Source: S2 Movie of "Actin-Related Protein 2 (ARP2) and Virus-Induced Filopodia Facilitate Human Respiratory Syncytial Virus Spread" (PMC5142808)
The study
The authors use siRNA to lower ARP2, a subunit of the ARP2/3 complex that takes part in actin polymerization, in human lung epithelial A549 cells. They infect the cells with RSV and test whether ARP2 matters at different stages of infection.

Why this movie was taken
It is the knockdown half of a live-imaging pair; the companion movie shows cells given a control siRNA. A549 cells were transfected with siRNA against ARP2 for 48 h, then infected with RSV-GFP at a low dose (MOI 0.1). The virus carries an added GFP gene, so green marks cells expressing viral genes; cells without GFP are not labelled. There is one panel and one colour, by confocal microscopy (63x objective). Imaging started 24 h after infection, with a frame about every 6 min; the printed clock counts from the start of imaging and runs from 0:00:00 to 22:37:00 (h:min:s). Scale bar 20 µm.

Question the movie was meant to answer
How do RSV-infected cells with reduced ARP2 look and behave over about a day, and does GFP appear in further cells?

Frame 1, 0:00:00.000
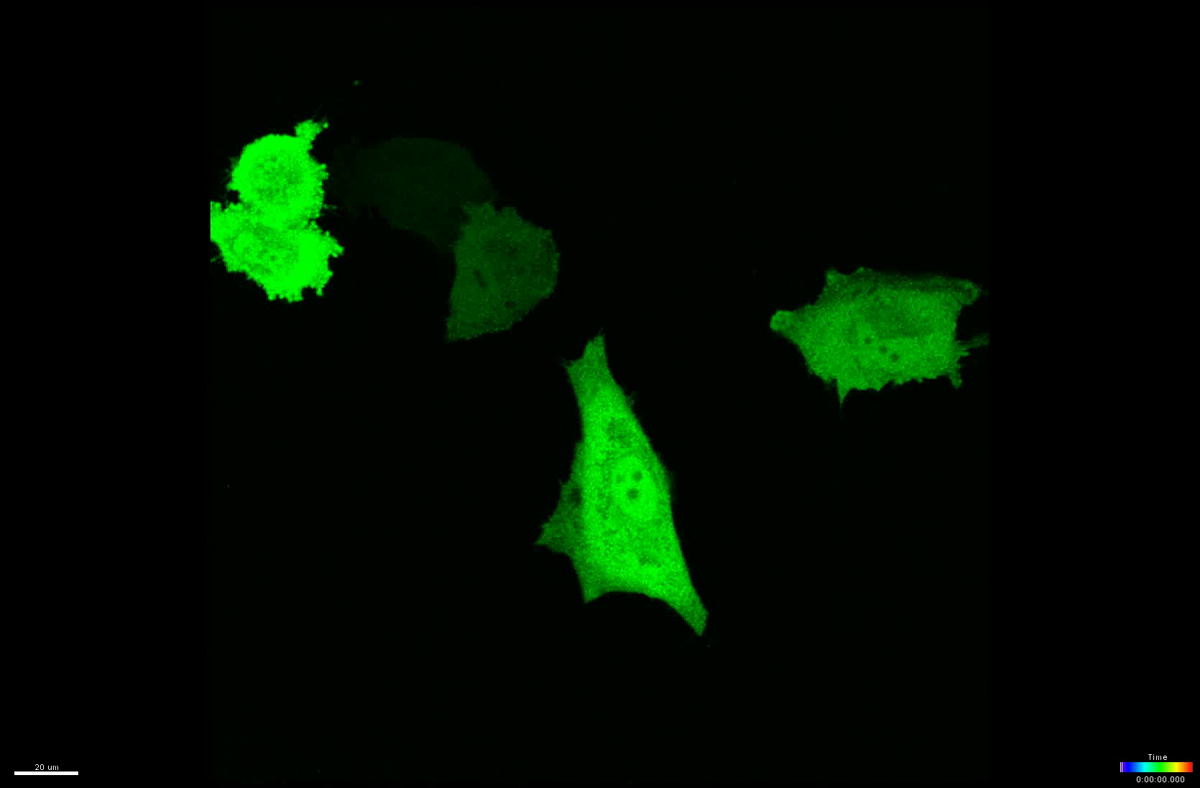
These A549 lung epithelial cells are producing RSV gene products about 24 h after infection and roughly three days after ARP2 siRNA was added. RSV replicates in the cytoplasm, where its polymerase transcribes the viral genes along with the added GFP. New virions then assemble at the plasma membrane, and infection can pass to neighbours by released virus, cell contact or cell fusion. The ARP2/3 complex nucleates branched actin, which normally drives lamellipodia; thin, unbranched protrusions can form through other nucleators such as formins. The movie asks how infected cells behave, and whether infection spreads, when this branching machinery is reduced.

About six cells already express GFP, at very different levels: two compact, touching cells are intensely bright, two are intermediate and two spread cells are faint. The faint cells were probably infected later or are expressing the virus more slowly. GFP fills cytoplasm and nucleus, leaving nucleoli dark, so it reports expression, not virion position. The brightest pair bears many short, knobbly protrusions and the right-hand cell has spiky corners, but one frame cannot tie these to infection or ARP2 loss. At this low dose, the dark areas probably hold uninfected, unlabelled cells.

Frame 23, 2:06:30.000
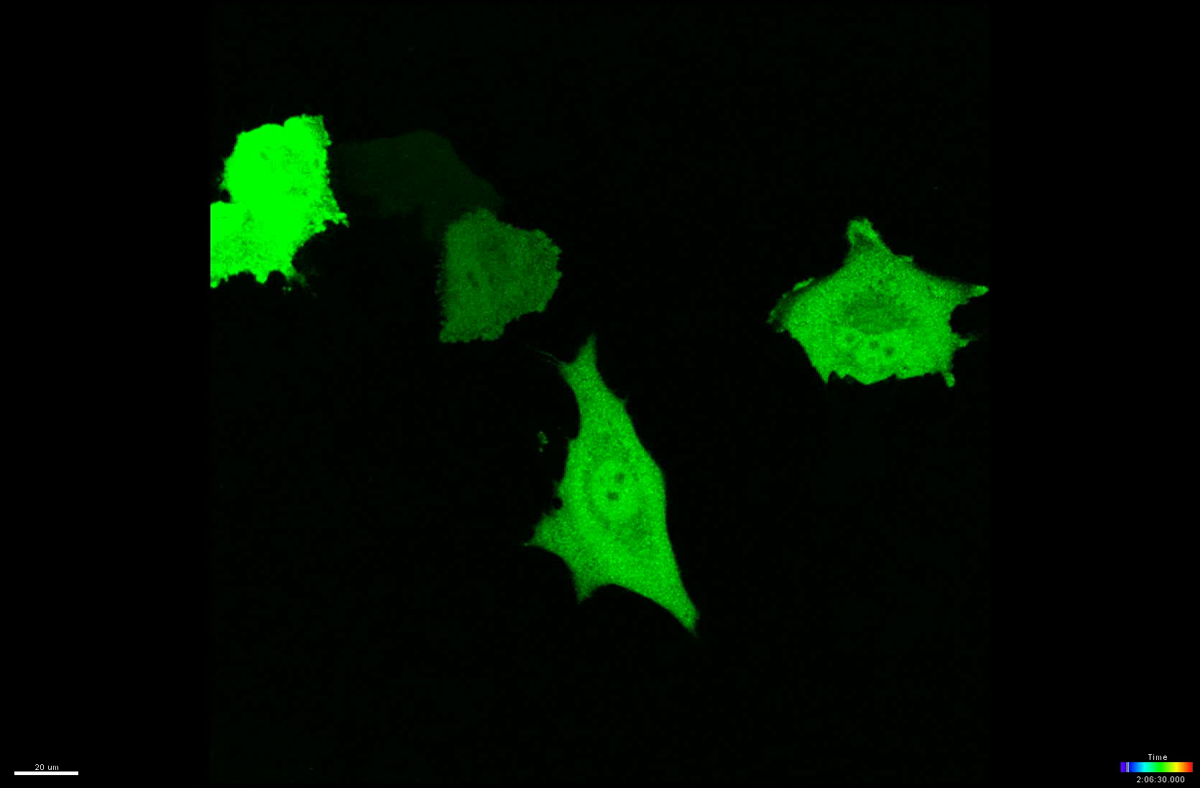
The infected cells keep remodelling their edges but barely travel, and no further cell switches on GFP in these two hours. The right-hand cell changes most: it spreads a broad, thin, ruffled margin along its upper side for much of the interval, then in the last 17 minutes or so drives one tall peak about 11 µm beyond that margin, leaving concave edges between the remaining points. The peak is new outward growth, while the concave edges beside it suggest actomyosin tension between adhesions that still hold. The thin sheet itself suggests that some branched actin remains, or that other nucleators compensate; the movie cannot separate these.

The elongated cell narrows, leaving small GFP-containing fragments beside its flank, probably torn-off retraction remnants rather than virus particles. A fine filament is left at its upper end where the cell had been wider, so it is probably a retraction fibre, which needs no outward actin growth. The dim cell above brightens by about half, consistent with continuing viral expression, while the faintest gains much less. The brightest pair is now saturated, so its gain cannot be measured.

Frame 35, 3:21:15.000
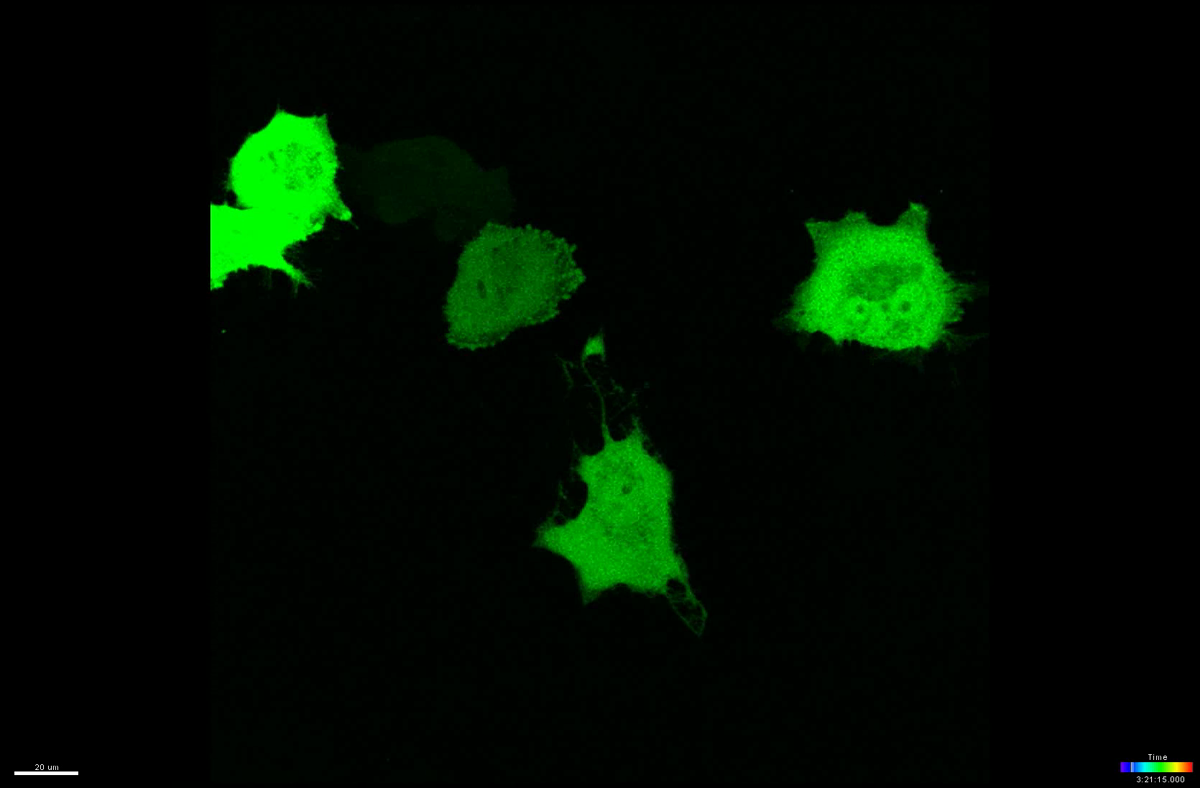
One infected cell contracts while parts of its margin stay anchored, and another shifts its whole body. The elongated cell withdraws both ends: its lower tail hollows into a thin loop, then its upper arm thins over roughly half an hour to a strand that still holds a GFP-filled tip at the old attachment site. Retraction from opposite poles argues for contraction rather than directed migration, probably actomyosin pulling the body in faster than adhesions release.

The right-hand cell hauls its lower edge forward by about 10 µm while its upper edge holds, then pushes out new peaks there, and only in the last few minutes pulls in its wide lateral corners, leaving fine fibres. Its centre moves about 10 µm at nearly constant area, so this is slow crawling, with rear retraction and front protrusion, more than simple contraction. Such movement is still possible with ARP2 targeted. Its dark nucleoli persist, arguing against mitosis. A slight focus change may make basal fibres clearer.

The dim cell rounds and gains a knobbly rim, so small protrusions still form. No new cell shows GFP.

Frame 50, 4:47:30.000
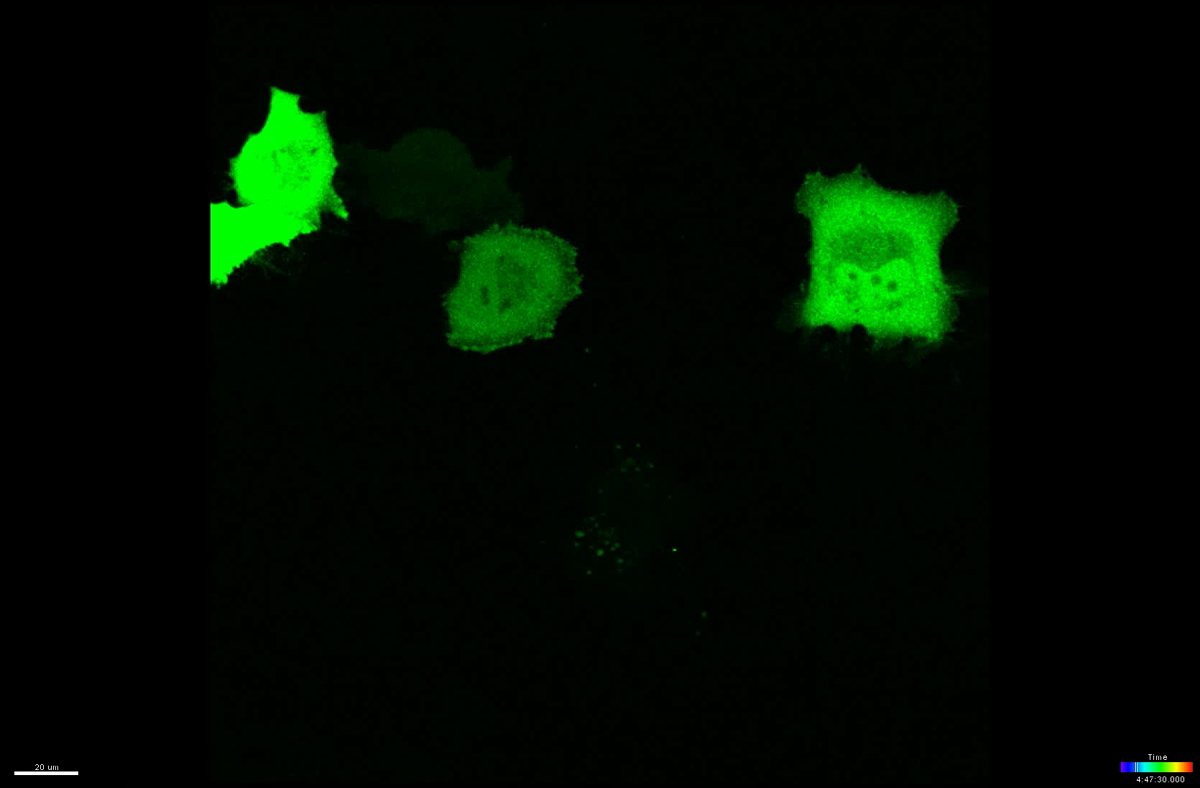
The elongated infected cell has probably died by membrane rupture. It keeps drawing in slowly while its fibres hold, then loses over 90% of its GFP within two frame intervals, about 11 minutes. Its neighbours stay bright and sharp, so bleaching or focus loss cannot explain this. Midway, with about 40% of the signal gone, rounded blebs bulge from its outline while the nucleus remains whole. Blebs that appear as GFP leaks fit membrane swelling away from a failing cortex, and the absence of earlier blebbing or fragmentation makes a lytic death likelier than classical apoptosis; the trigger (infection, knockdown or light) is unknown. A faint ghost and scattered puncta remain where the body lay, fitting soluble GFP escaping while some stays trapped in vesicles or debris, and arguing against simple detachment. The anchored tip empties too, suggesting its strand still connected it to the cytoplasm.

The right-hand cell shows that contraction need not lead to death: it extends pointed peaks about 12 µm further, then fills in between them and re-spreads into a squarer, larger shape with broad upper corners. Its protrusive machinery therefore still works. No new cell shows GFP; any virus released by the rupture would probably need hours to reveal itself.

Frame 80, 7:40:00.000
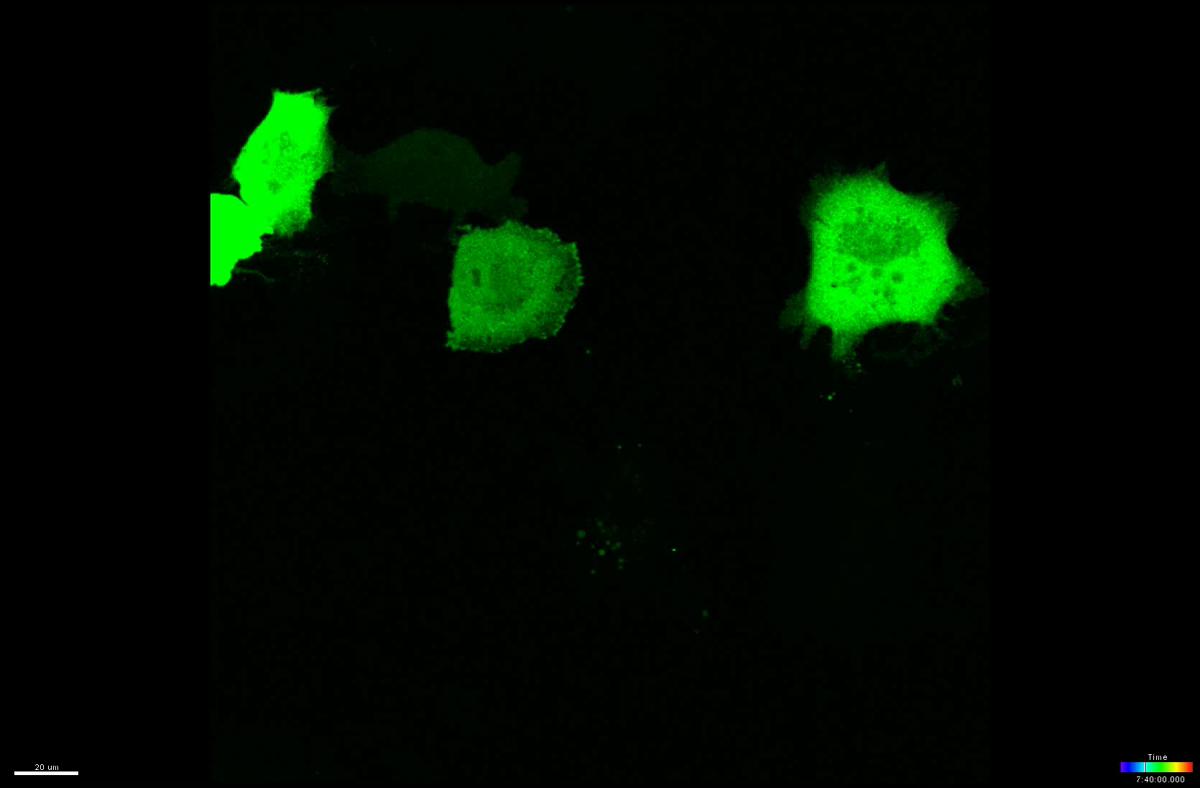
The right-hand infected cell continues making or retaining GFP while reshaping in place. Its interior brightens, although a thicker, more contracted body could add to this. It pulls its broad upper corners inward, while its lower side tapers around frayed, anchored strands and then broadens again, with thin veils beside it and small puncta left beneath, probably retraction remnants. Protrusion and retraction nearly balance, giving little net movement. Its three dark spots keep their places inside a GFP-rich, lobed nucleus, so they are probably nucleoli. The dimmer, granular oval indenting that nucleus, over 25 µm long, is then cytoplasm crowded with something that excludes GFP. In A549 cells RSV gathers mitochondria beside the nucleus near the microtubule-organising centre (PMC6598784), a plausible but untested identity here.

The lower cell of the brightest pair withdraws, leaving fine fibres. The dim cell, now of intermediate brightness, straightens one side while keeping a studded, convex opposite edge, suggesting uneven tension and adhesion, and holds a similar GFP-poor body beside its nucleus.

The ruptured cell does not recover: its ghost fades, but some puncta stay fixed, as attached debris would. No new cell clearly shows GFP; less than three hours after rupture is probably too soon to judge spread from that death.

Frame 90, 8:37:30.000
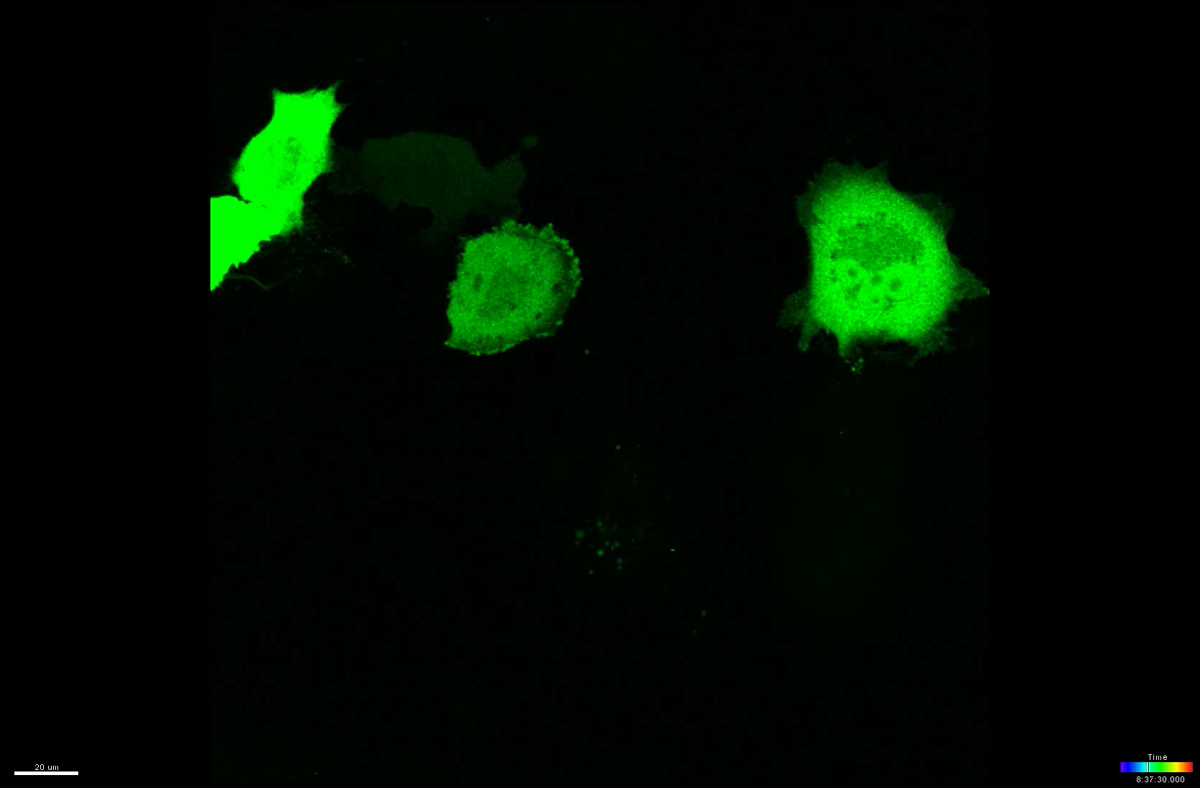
The infected cells stay attached and reshape locally, with the faint cell now the most active. Its far end pushes out a few micrometres, then the stalk thins to leave a small knob, so early extension gives way to narrowing. A low lobe also spreads toward the intermediate cell, whose facing corner draws back. The faint cell can therefore still protrude with ARP2 targeted, through residual branched actin or another nucleator. Although these two cells come very close, each keeps its own GFP level, which argues against cytoplasmic fusion.

In the brightest pair, the upper cell narrows toward its lower neighbour and draws out a pointed corner; saturation hides whether their cytoplasm is joined. The right-hand cell fills much of its arched lower edge, and its nucleoli and the GFP-poor body beside its nucleus persist. Just below it, a very faint, cell-shaped signal emerges during this hour, barely above background but with a consistent outline. Another cell is probably becoming GFP-positive, either by starting viral expression or by receiving GFP from the right-hand cell.

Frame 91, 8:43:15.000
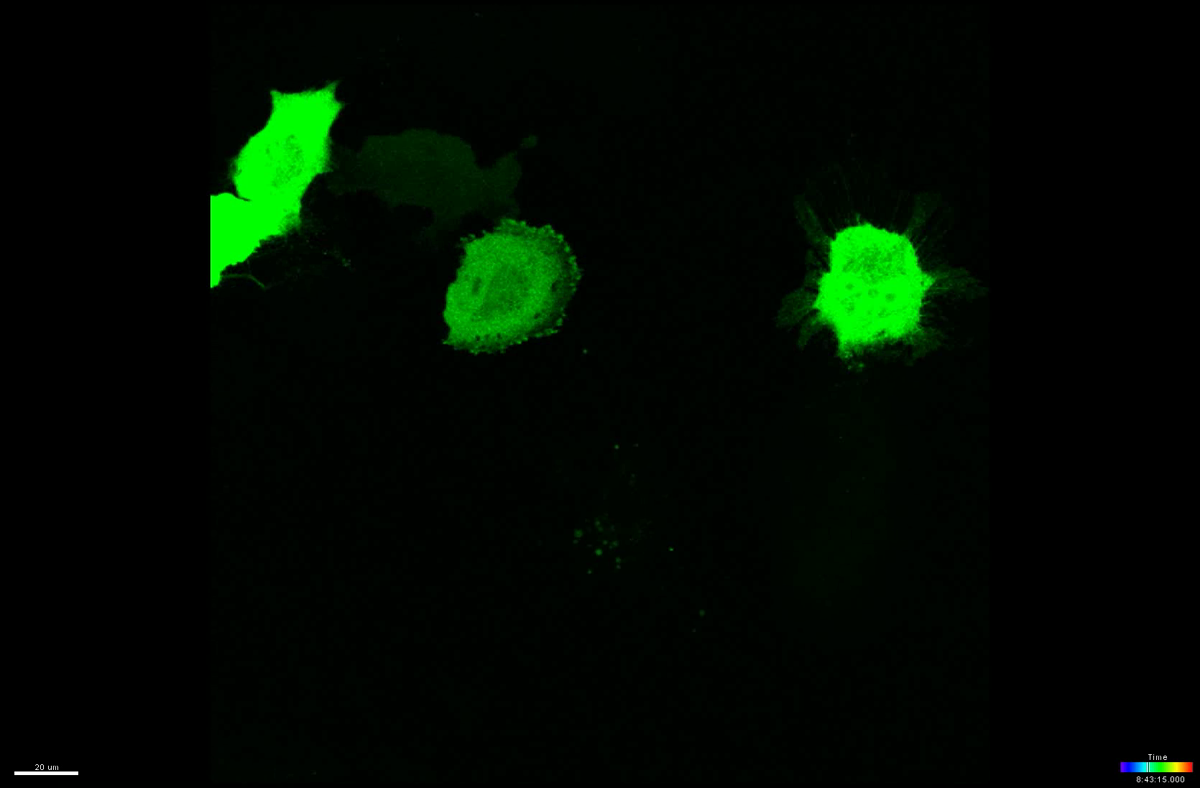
The right-hand infected cell collapses inward within one frame interval, under six minutes, far faster than its earlier reshaping. Its area falls by over 40% and its upper edge retreats about 16 µm while its lower edge hardly moves, leaving radial fibres and thin veils out to the old margin. These are retraction fibres and membrane still held at adhesions, not new protrusions. A surge of actomyosin contraction, perhaps driven by RhoA or calcium, is the likeliest cause; abrupt loosening of adhesions under existing tension could contribute.

The body brightens sharply, but viral expression could hardly rise so much this quickly: the same GFP is probably packed into a thicker, smaller cell. Retained GFP argues against the rupture that ended the elongated cell, although this could precede death. The nucleus with its nucleoli and the GFP-poor body beside it persist, and the speed also makes mitotic rounding unlikely. The other infected cells change little, so a field-wide disturbance is improbable. The faint cell-shaped signal below keeps strengthening, and its upper end now lies close to the collapsed cell's lower edge.

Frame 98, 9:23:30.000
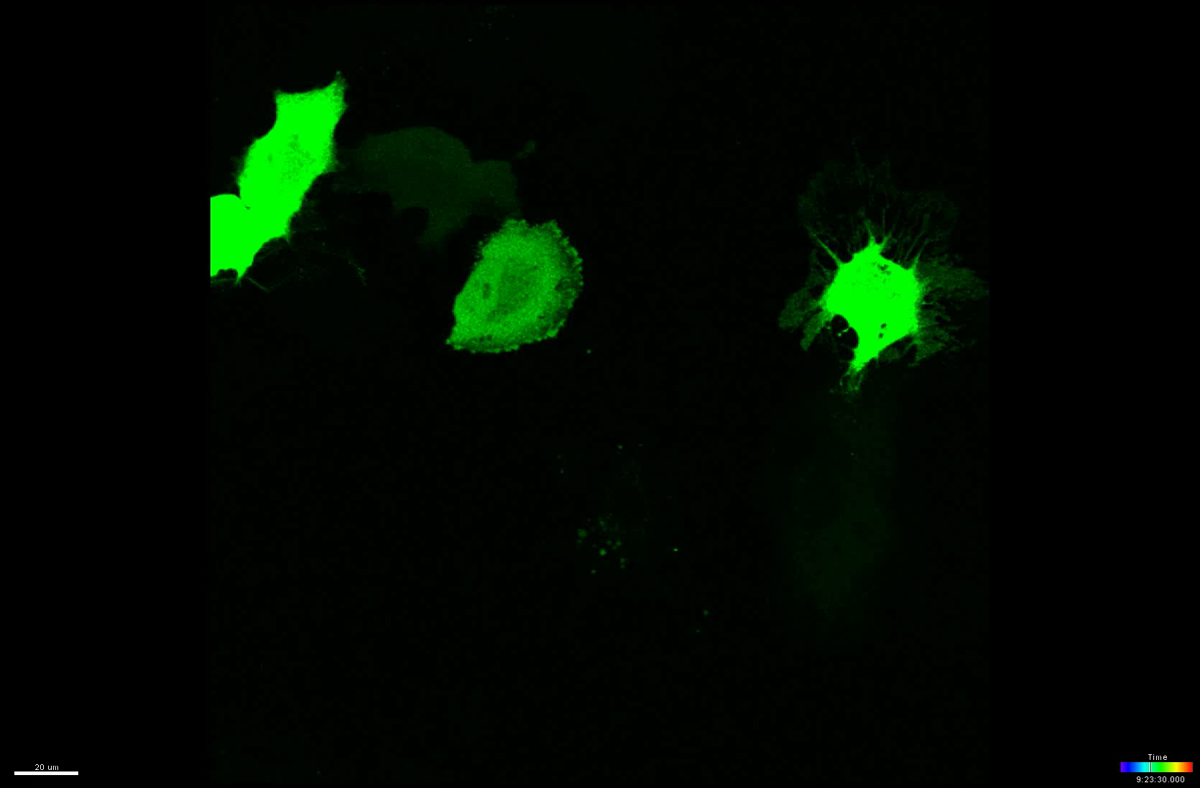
The right-hand infected cell survives its collapse so far. It contracts further for about ten minutes into a compact body, becomes nearly round, then re-spreads over roughly the last quarter-hour. GFP-filled points advance along the anchored fibres and a lower tail re-forms. The surge of contractility was therefore probably transient, and the retained adhesions and membrane likely guide re-spreading. Thin points rather than a broad sheet fit unbranched, formin-type growth, but cytoplasm refilling old fibres would look similar. No daughters appear, again arguing against division. Sharp GFP-free holes now open in the body, probably vacuoles or gaps between strands.

The large, faint cell below it brightens much faster than before, roughly tripling above background in 40 minutes. It may be starting viral expression. However, the rise steepens just as its neighbour contracts, and its upper end reaches that neighbour's re-formed tail, so GFP squeezed through a narrow cytoplasmic bridge is a real alternative. Glare from the bright neighbour seems less likely, as the signal is strongest away from it. If it is expressing virus, infection probably preceded the rupture about 4.6 hours ago; its source is unknown.

